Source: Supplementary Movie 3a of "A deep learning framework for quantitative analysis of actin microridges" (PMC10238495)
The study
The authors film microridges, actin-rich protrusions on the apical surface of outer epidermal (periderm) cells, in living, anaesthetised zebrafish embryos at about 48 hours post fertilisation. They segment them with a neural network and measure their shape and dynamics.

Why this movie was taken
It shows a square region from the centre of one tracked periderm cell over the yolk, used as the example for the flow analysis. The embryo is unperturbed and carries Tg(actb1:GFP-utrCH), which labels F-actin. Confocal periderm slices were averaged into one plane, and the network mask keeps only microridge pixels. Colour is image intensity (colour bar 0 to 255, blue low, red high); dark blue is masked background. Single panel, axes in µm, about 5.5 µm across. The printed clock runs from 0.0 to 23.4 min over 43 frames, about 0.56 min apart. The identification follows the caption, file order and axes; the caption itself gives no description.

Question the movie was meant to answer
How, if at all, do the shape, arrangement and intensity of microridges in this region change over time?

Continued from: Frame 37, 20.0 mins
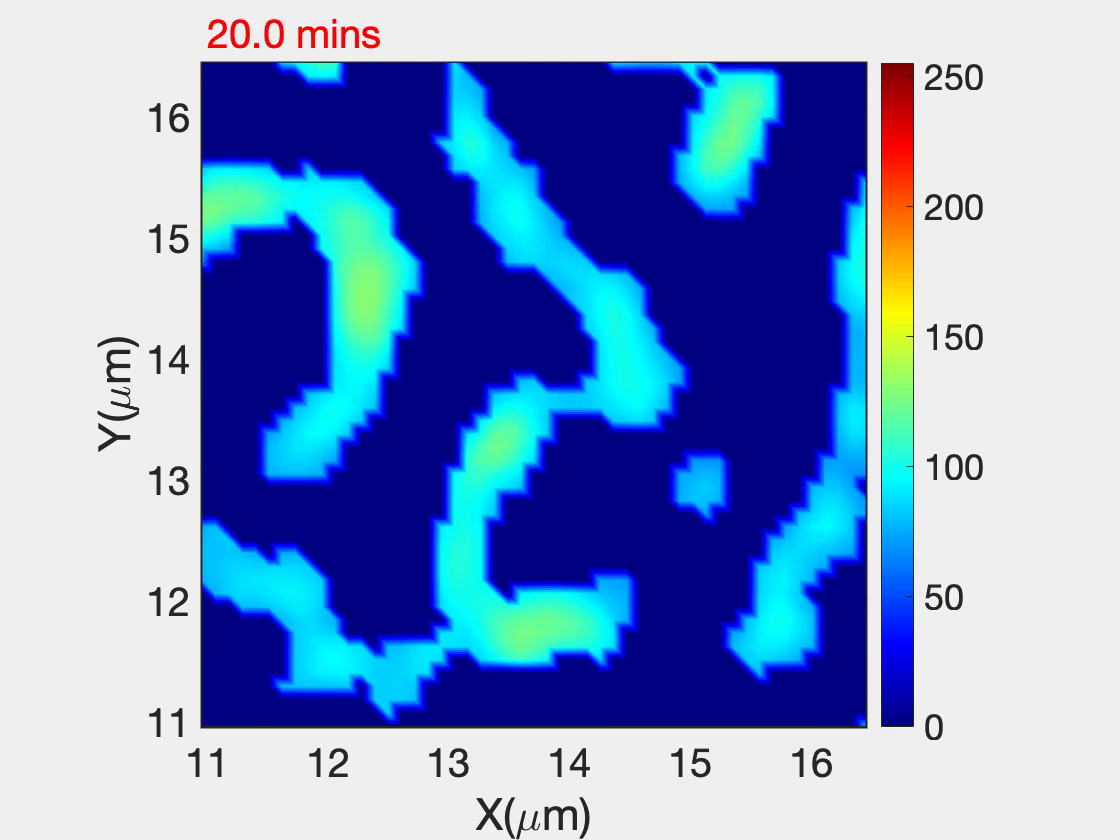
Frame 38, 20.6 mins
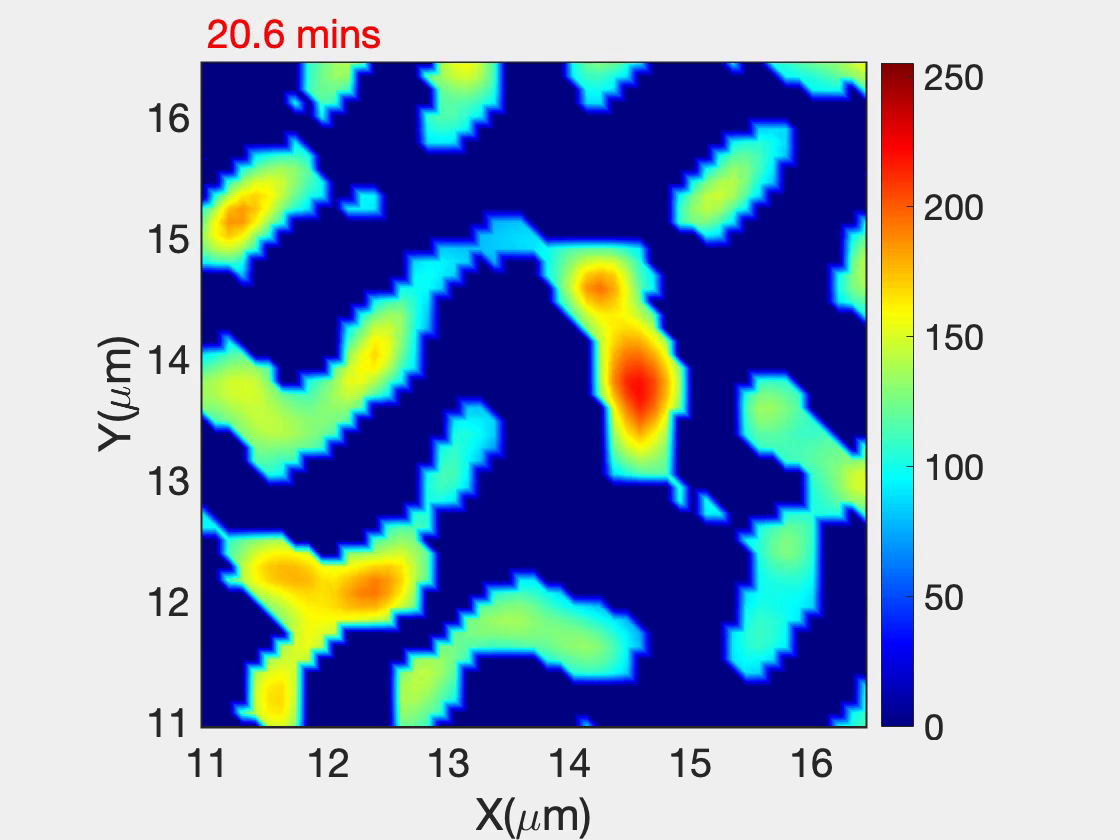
The periderm cell has probably not swung back into clustering; the sequence jumps again here. The whole cell's ridge pattern fits the previous frame poorly but fits the odd frames at 17.8 and 11.7 min well, so this picture most likely follows them in time rather than the one printed before it. The swap of partners between the arc, limb and curved ridge is therefore the join between two separate moments.

Read after its likely predecessor at 17.8 min, the frame shows a real gathering of F-actin. Allowing for a shared shift of about 0.4 to 0.5 µm, the arc's focus rises from about 1.7 to 2.5 times the cell's typical signal and a second one reaches 2.2. The lower ridges form a branched group with foci near 2. The limb stays linked to the arc through a stretch of only about 80, so a contact between them is present in both frames. Its far end now joins the next ridge, which has lost the strong foci it had. Myosin-driven clustering with local actin assembly would fit, though height may contribute.

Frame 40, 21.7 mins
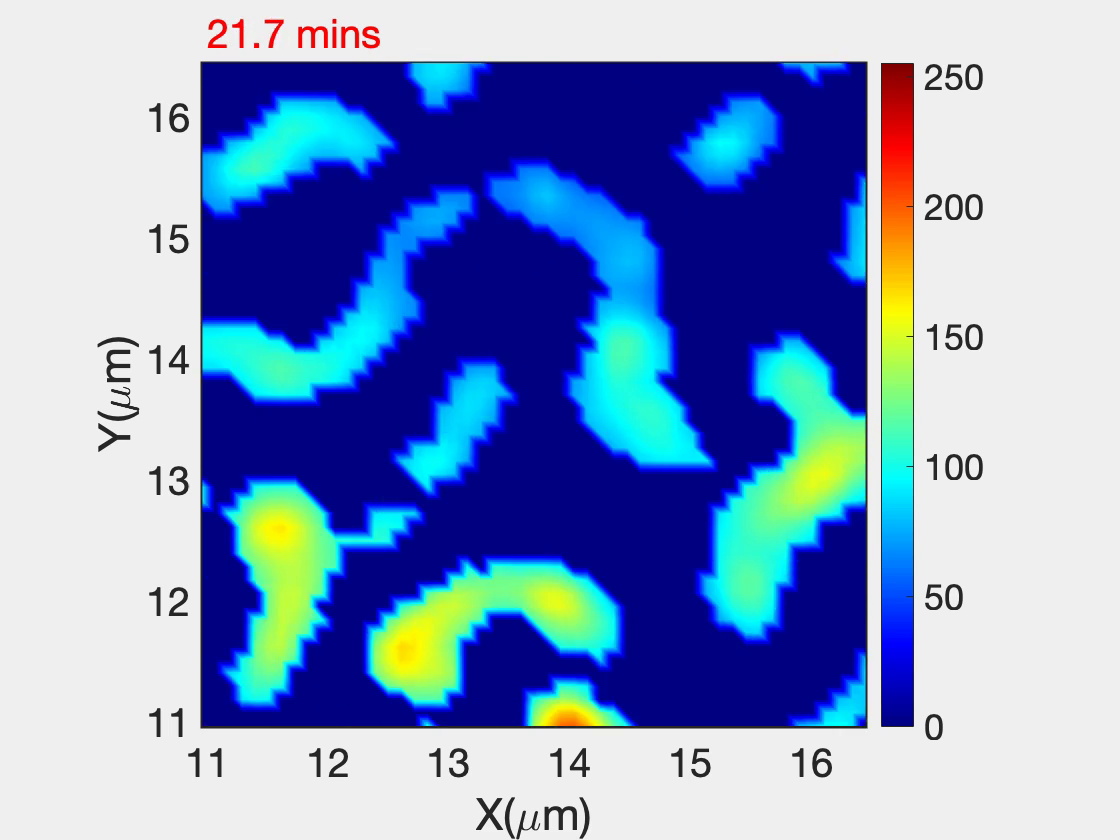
The periderm cell has dispersed the arc's F-actin along the ridge, mostly within half a minute. Its foci near 190 and 225 fell to about 90 to 115, and the upper part then faded to about 75, while the ridge stayed continuous and lengthened to about 3 µm or slightly more. Frame scaling explains only a small part of this, since the main focus falls from 2.5 to about 1.5 times the cell's typical signal. The limb parted from the arc, ending a link also present in the similar frame at 17.8 min. The pale link stayed with the arc, suggesting that the break came at the limb's end. The arc's foot briefly touched the far-side ridge by a thread, then let go.

Lower down, the curved ridge first joined the lower complex through a broader junction, then broke free near 85, leaving a short stub on a thread. The neighbouring bottom ridge rose from about 140 to 185 at one end, then evened out to two foci near 155 and 165. On the far side, two ridges fused, and F-actin there climbed to about 155.

Rises beside falls fit locally timed myosin-driven clustering and actin turnover better than focus alone, though ridge height may contribute. The last shared shift, about 0.55 to 0.65 µm, is probably bulk motion.

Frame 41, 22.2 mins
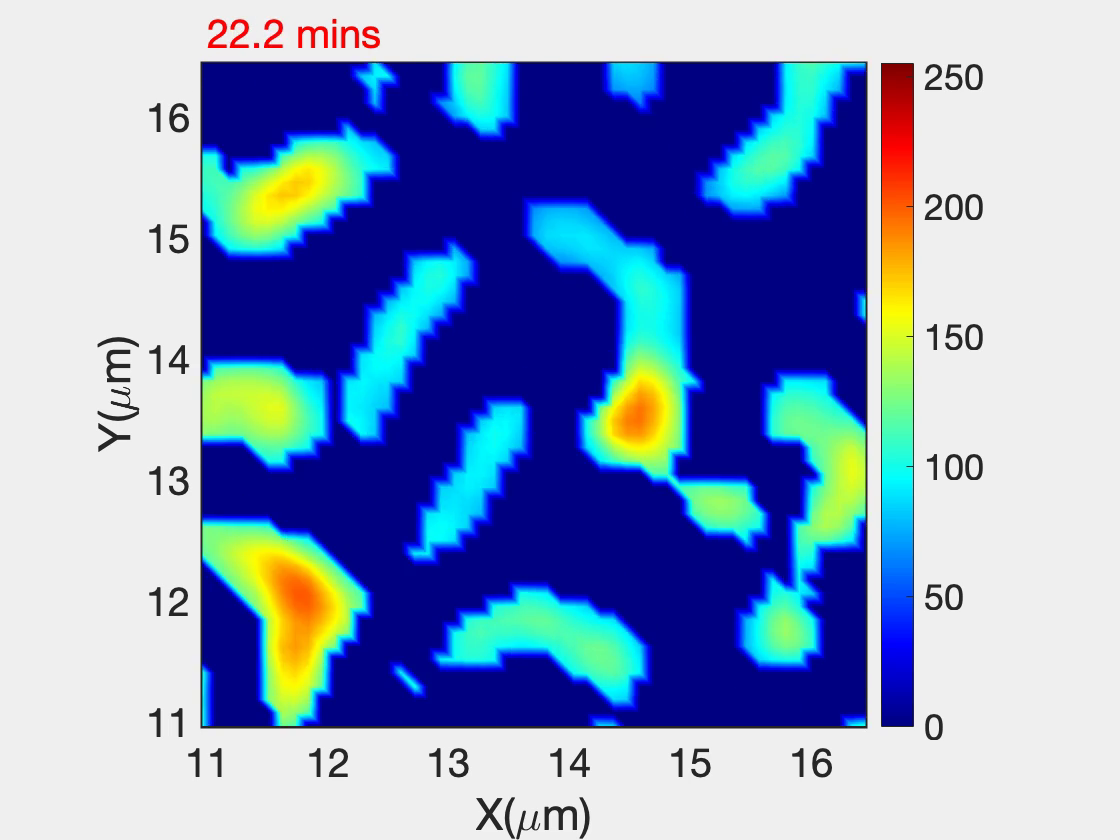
The periderm cell has begun another clustering phase within about half a minute, and ridges are parting beside the new F-actin foci. Allowing for a shared shift of about 0.4 to 0.5 µm, the arc's focus near 115 has condensed in place to about 195, from 1.5 to over 2.2 times the cell's typical signal, while the arc's foot is now a small piece held by a thread. The limb has split in the mask: its outer part rose from about 115 to 150, and the rest remains as a slender ridge near 95 to 100. Unmasked, the gap between them still holds about four fifths of the slender ridge's contrast, so the limb has thinned rather than come fully apart. The faintest stretch, near 75, survived and recovered. Low F-actin alone therefore does not predict where ridges part; inward pull around a focus may matter more.

The lower complex gained a little, to about 2.3 times typical, and lost its threaded stub, but the bottom ridge beside it fell from about 2.2 to 1.4. A fall this large beside condensing foci favours local clustering and turnover, probably with myosin, over focus alone, though ridge height may contribute. On the far side, the recent fusion holds while the ridge's other end narrows to a thread.

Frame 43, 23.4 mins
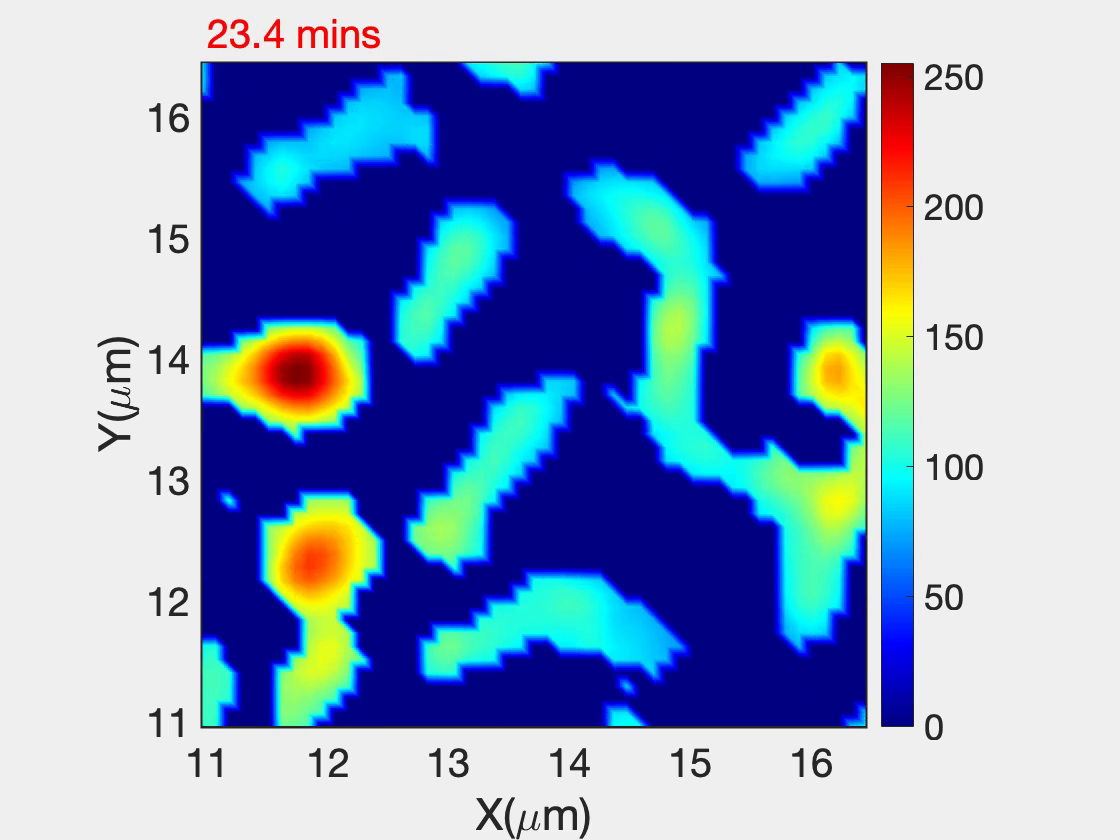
The periderm cell is still alternating between linking ridges and clustering their F-actin in the last printed frames. Within half a minute the limb's outer part rejoined the slender ridge even as its focus rose from about 150 to 230, so clustering does not always break links. The curved ridge also bridged to the lower complex as that complex's F-actin fell from about 200 to 170. Both links then opened in the mask, with the foci compacting to about 250, the brightest point in the cell, and 210. Weaker signal still spans the limb's gap unmasked.

The arc did the reverse: its focus near 195 spread to about 110 as the foot fused back, and it has now joined the far-side ridge through F-actin near 105. Meanwhile the horizontal branch fell from about 170 to 90, so focus alone cannot explain the opposite changes. Myosin-driven clustering with local actin turnover fits, though ridge height may contribute.

This frame leads straight into the one printed 0.0 min: the two match across the whole cell as closely as consecutive frames do. The recording was probably played in file-name order, so this last run and the odd frames at 5.6, 11.7 and 17.8 min came first. In that order the unperturbed cell's ridge pattern drifts steadily, and the printed last frame is not its end state.

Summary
The periderm cell maintains a set of apical F-actin ridges whose contacts and actin density keep changing while the pattern drifts slowly. In other work, Arp2/3-nucleated actin sustains ridges (PMC4309568, PMC6704121); myosin II is implicated in forming them (PMC7535935) but was dispensable for their maintenance (PMC4309568). Neither was visible here.

The printed clock is probably not the true order. Whole-cell ridge patterns match best if the frames printed 5.6, 11.7, 17.8 and 20.6 to 23.4 min come first, followed by 0.0 to 5.0, 6.1 to 11.1, 12.2 to 17.2 and 18.3 to 20.0 min, as happens when numbered files are sorted as text. In this order consecutive frames share about 0.8 of their pattern. The abrupt changes at 5.6, 11.7, 17.8 and 20.6 min are then joins between separate moments, not remodelling. Intensity is also rescaled in each frame to the cell's brightest spot, which explains the shared dimming at 6.7, 15.6 and 20.0 min.

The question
Shape and contacts change on a scale of half a minute to a few minutes. Ridges join and part, and the longest connected network, about 9.5 µm, is printed at 20.0 min, probably the last frame recorded. Many partings belong to the mask: in most of those checked, the unmasked gap kept over half the ridges' contrast. Some links are clearly new, as when the diagonal ridge joined the long ridge's foot at 4.4 min. Arrangement persists between neighbouring frames but changes gradually, the match falling from about 0.8 to 0.3 over some 18 minutes. It does not return: 23.4 and 0.0 min look alike because they are probably consecutive.

Intensity fluctuates locally. Foci rise to about 2.7 times the cell's typical signal at 23.4 min and spread again. In the likely order F-actin becomes somewhat more even, the brightest ridge signal falling from about 2.0 to 1.7 times typical between the first and last thirds. One cell, a moving window and possible height changes limit this.

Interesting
1. The pattern drifts rather than resets. Gradual exchange of contacts, with keratin or the cortex slowing it, could explain this. I am confident of the order, not the cause. The original time stamps would confirm the order; keratin disruption would test the cause.

2. F-actin foci come and go within a minute or so, and neighbours can change in opposite directions, as at 8.3 min. This is probably local clustering or assembly. Confidence is moderate, since height also affects intensity. Unscaled z-stacks with myosin II and membrane reporters, plus acute myosin or Arp2/3 inhibition, would separate these.

3. Links do not need dense F-actin: long ridges stay joined near the cell's typical signal, and weak bridges often persist where the mask shows a gap. Ridges may part and rejoin by thinning and refilling. Confidence is moderate. Membrane imaging would show whether the protrusion itself is ever cut.

